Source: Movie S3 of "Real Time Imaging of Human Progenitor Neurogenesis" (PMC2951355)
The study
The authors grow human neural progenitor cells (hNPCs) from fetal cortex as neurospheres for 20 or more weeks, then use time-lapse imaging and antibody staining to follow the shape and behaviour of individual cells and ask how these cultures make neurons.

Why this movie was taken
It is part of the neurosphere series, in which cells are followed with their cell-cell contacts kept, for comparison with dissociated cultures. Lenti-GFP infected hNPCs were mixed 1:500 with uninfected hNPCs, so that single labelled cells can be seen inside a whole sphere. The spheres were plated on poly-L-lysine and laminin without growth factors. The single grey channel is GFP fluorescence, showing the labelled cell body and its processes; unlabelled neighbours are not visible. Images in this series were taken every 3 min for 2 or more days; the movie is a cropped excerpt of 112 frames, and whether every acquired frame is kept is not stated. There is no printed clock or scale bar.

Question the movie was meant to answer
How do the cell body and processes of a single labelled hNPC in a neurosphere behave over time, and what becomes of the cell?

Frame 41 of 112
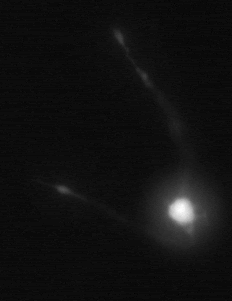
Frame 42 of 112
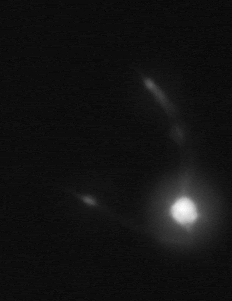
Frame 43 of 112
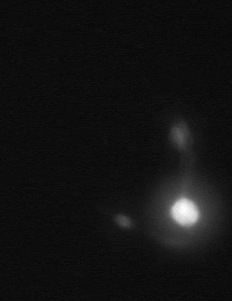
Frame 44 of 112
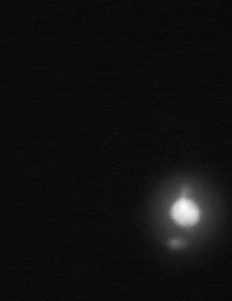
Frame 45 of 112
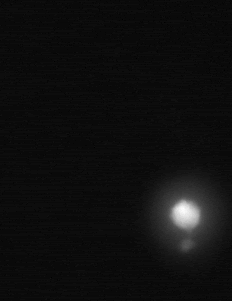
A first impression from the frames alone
The cell appears to divide along the line joining the two sites where its processes were withdrawn. Seen: the last stump of the longer process sits on the upper face (frame 44), and the last process drains into the underside (frames 45-48). After a round plateau with no visible arms, the lobes form one above the other, roughly along the line between those two sites (frame 58). Established: in adherent cultured cells, retraction fibres and adhesion geometry can orient the spindle. Inference: even a progenitor that withdraws both processes may keep a cortical or fibre memory of its bipolar shape, so each daughter forms near one former process site. The notes describe division and withdrawal separately and do not compare their axes. This is one cell seen in projection, so chance alignment is quite possible.

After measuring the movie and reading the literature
Cell divides roughly along its withdrawn-arm line
A human brain progenitor pulled in both long arms, rounded up, and then split roughly along the line joining the two places where the arms had entered the cell body, which the source paper already gives as its rule for this kind of division.

What cannot be tested comes first. These movies have one GFP or phase channel, no depth, and no spindle or chromatin label, so no claim about a fibre or cortical memory can be settled. What can be tested is an angle.

In Movie S3 the long upper process drains into the top of the soma by frame 44. The left process does not enter from the left: its tip swings beneath the cell and merges at the lower right in frames 44-47, at the place of a short arm present from the start. The line joining the entry sites lies at 170-173 degrees clockwise from up. After a round interval, the lobes at frames 57-62 lie at 150-160 degrees. The mismatch is 10-22 degrees in 1 of 1 cell. A random axis would come this close about one time in five. The match holds only early, since the pair later turns, and only at the soma, since both distal arms run up and left.

The other five movies gave six scorable divisions, of which 3 of 6 are roughly aligned. Two cells that withdrew their arms fully agree: S2 by eye and the second division in S5, about 20 degrees from its last elongated shape. Among four that kept a process, only S4 is near alignment. S1 divides about 75-80 degrees off its process, the first division in S5 about 60 degrees off, and S6, a symmetric division, nearly across its arms. Three divisions were not scored. So 3 of 3 fully withdrawing cells align within about 40 degrees, which chance would give about 9% of the time, and the grouping was made after looking.

The best explanation is ordinary division along the earlier soma axis, kept through mitotic rounding. The lower arm reappears at 153 degrees, where it was before, but the upper one regrows 2-13 pixels beside its old course, so a surviving track is not shown.

The source paper already states the finding. It describes symmetric divisions, citing this movie, as complete retraction followed by a plane approximately perpendicular to any major axis, and Fig 5A-D shows this cell. Fig 2 shows it in dissociated cells; Figs 3, 4 and 6 add no angles. Known mechanisms include edge retraction with caveolin-1 and chromatin-driven patterning that needs no physical memory. The new part is small: one measured angle and the entry-site detail. The result is real but ordinary.

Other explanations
(1) Chance alignment in projection. For: one cell here, a 20 deg window covers 22% of random axes, and 3 of all 7 scored divisions are far off at onset (S1, S5 first, S6 second). Against: the 3 far-off cells had all kept a process, and the paper reports the rule as general for symmetric divisions. About 30%. (2) Lobes pushed into line after cytokinesis. For: S5 first-division lobes turn from 46 to 97 deg, S1 lobes turn within a few frames, and the S3 axis drifts later. Against: in S3 the tilt is present in the first lobed frames, 57-58. About 5%. (3) Soma shape rather than arm sites sets the axis; a variant of the main explanation. For: in S6 the division axis, 65-68 deg, is nearer the soma axis, 39-59 deg, than the arms, about 327 and 114-141 deg; S5 second division follows its last elongated soma shape (105 deg then 85 deg). Against: in S3 the pre-mitotic soma is nearly round and its weak axis wanders.

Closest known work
Nearest is PMC2951355 (source, opened in passages): same cell and same rule in words; what is left as new is only an angle for this cell (10-22 deg) and the note that entry sites, not distal arms, give the line. PMC4910015 (opened in passages): in HeLa cells edge retraction during rounding correlates with the spindle axis through caveolin-1 and Galphai1-LGN-NuMA; same idea, but with labels and statistics and in another cell type. PMC7521479 (opened in passages): cells that round up still align spindles with the interphase long axis, and chromatin-driven cortical patterning can suffice without a fixed cue or physical memory; weakens the fibre-memory inference. PMC7619237 (opened in passages): interphase shape governs mode and symmetry of mitosis, including mouse neural progenitors on micropatterns; mainly cells that avoid rounding. PMC7614879 (abstract only): retraction fibres guide the spindle and give a memory of interphase shape.

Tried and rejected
Saturation, drift and spliced frames: none explains it. Pre-mitotic soma ellipse as predictor in S3: weak and wandering. Exact retrace of the upper process: came out against, the regrown process lies about 2-13 px to the right of the old one, so a surviving track is not shown. S5 automated centroids are unreliable during its field shift (498-519), so 526 onward was used with visual checks. S6 frame 3055 segmented one lobe only and was ignored. The long process beside the S5 second division stays put while the cell moves off it, so it was not taken as that cell's own arm. Not possible here: 3D angle, chromatin or spindle label, fibre cutting.

